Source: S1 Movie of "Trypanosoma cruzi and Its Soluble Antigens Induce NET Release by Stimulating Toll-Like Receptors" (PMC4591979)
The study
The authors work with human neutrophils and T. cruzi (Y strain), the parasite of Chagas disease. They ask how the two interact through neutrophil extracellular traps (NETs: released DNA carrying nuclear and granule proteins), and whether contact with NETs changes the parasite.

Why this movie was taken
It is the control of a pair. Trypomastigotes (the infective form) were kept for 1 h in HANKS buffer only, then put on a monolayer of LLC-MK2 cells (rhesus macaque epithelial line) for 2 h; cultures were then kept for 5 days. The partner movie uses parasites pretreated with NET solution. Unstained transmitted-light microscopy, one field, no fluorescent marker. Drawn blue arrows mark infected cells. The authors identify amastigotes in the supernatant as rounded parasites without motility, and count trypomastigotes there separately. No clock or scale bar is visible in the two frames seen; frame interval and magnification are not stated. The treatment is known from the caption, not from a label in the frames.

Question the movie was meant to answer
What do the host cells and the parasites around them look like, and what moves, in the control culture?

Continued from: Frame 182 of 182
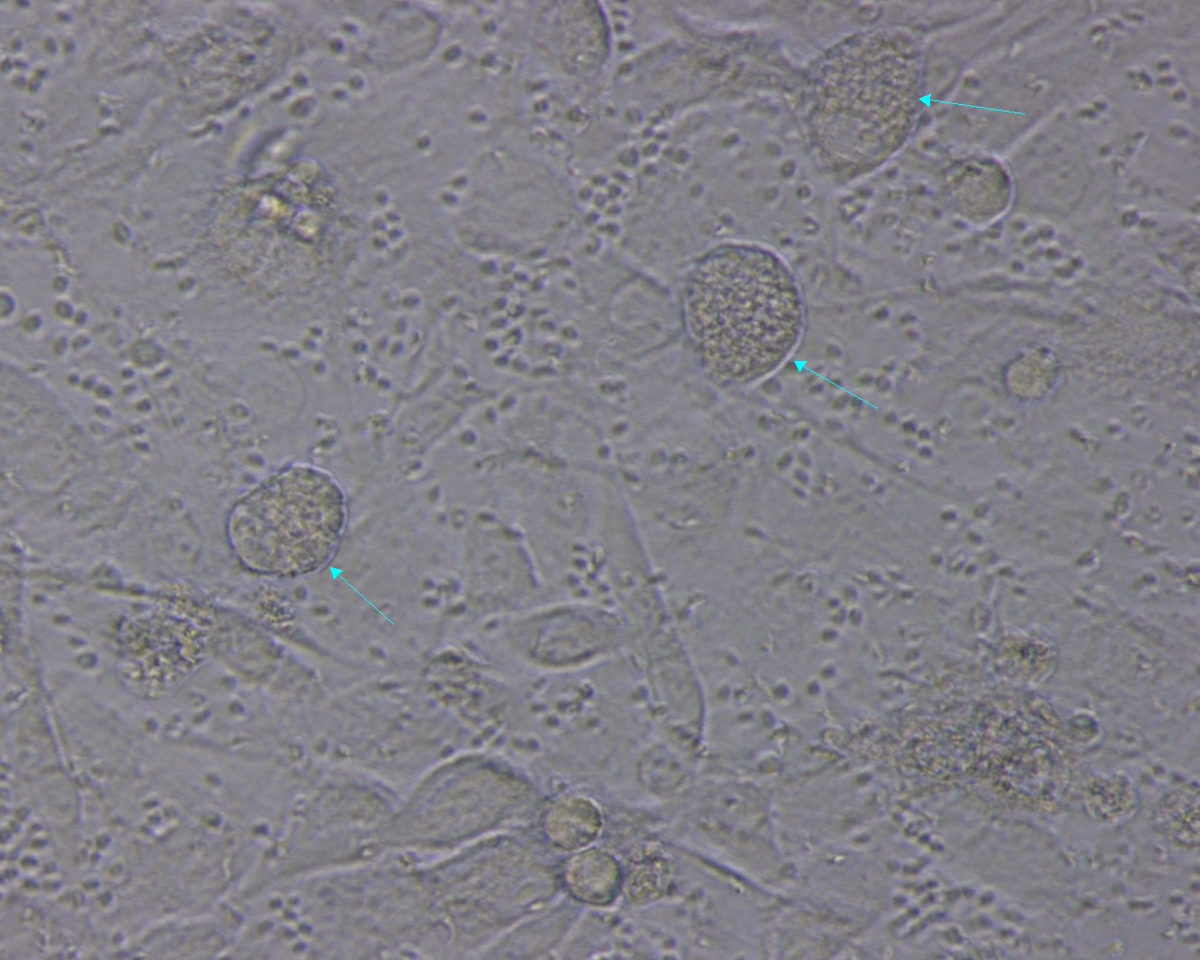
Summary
*T. cruzi* normally divides as amastigotes in the host cytosol, turns back into motile trypomastigotes and leaves when the cell ruptures. This culture appears late in that cycle, although no transformation or rupture is seen. From frame 1, three swollen LLC-MK2 cells are packed with fine granules, probably parasites, among flat neighbours and ragged host remains. Through frame 182, granules in these hosts keep rearranging without net flow inside closed rims, losing most of their pattern within about five frames in the middle host. Crowded, wriggling parasites probably drive this, though Brownian motion is possible. Each host keeps a smoother area at one edge that does not join the churn, probably its displaced nucleus. One half of the small ragged patch below the lowest host churns too, so it is probably another loaded cell, whereas the large ragged patch is still. Outside, most oval bodies, probably amastigotes, hold their places, though a minority shift and clusters slowly change shape. Dozens of slender bodies, very probably trypomastigotes, bend and straighten, many at the same spot for tens of frames. Around frames 19–45 one, or several in turn, works around the rim of a small granular round cell and leaves. The lowest host's rim wavers slightly. Real durations are unknown: the frame interval is not given, and the contents of all hosts jump together at intervals, most often around frames 156–173, so time is probably skipped there.

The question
The movie answers this largely. Host appearance is clear: the three arrowed cells stay loaded and intact while flat neighbours stay spread (frames 1, 51, 95, 145, 182). Granules move inside the hosts throughout, fastest in the middle one, and stop at the nucleus-like areas. Outside, many parasite-sized ovals are settled, while slender bodies beat among them, seen well between the upper two hosts (frames 5–16, 78–93), beside the middle host (42–61) and next to the spindle-shaped cell (24–39, 167–182). These can be followed between neighbouring frames, and their bending makes trypomastigotes the best reading, though no stain confirms it. Some settled bodies may be debris or lie inside flat cells, so the movie cannot give an extracellular amastigote count. It shows no release. The partner movie also shows a churning, unruptured host, in a field with more densely packed ovals, but one field of each cannot establish a NET effect.

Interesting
1. Sustained churning without rupture suggests that parasite movement alone may not open the host promptly. Egress elsewhere is sudden, with the host membrane intact until just before it (PMC8262949), so intact rims here do not exclude imminent release. I am confident of the churning, less so of its driver: trypomastigotes, amastigotes with beating short flagella (PMC10128032) or Brownian motion. Faster imaging of fluorescent, stage-marked parasites with a host membrane dye, compared with immobilised parasites, would test this.

2. The still, smooth area in each loaded host suggests that parasites fill the cytoplasm and push an intact nucleus aside. I am confident that it persists, most clearly in the uppermost host, and fairly confident that it is a nucleus there because of its nucleolus-like spot. A live nuclear dye and confocal stacks would settle it.

3. Many trypomastigote-like bodies beat in place instead of swimming away, and one seems to probe a rounded cell. They may be attached to host surfaces before invasion, caught on debris, or confined by neighbours. I am confident of the wriggling in place, but not of its cause. Labelled parasites followed at a known frame rate, with a marker for entry, would separate these.

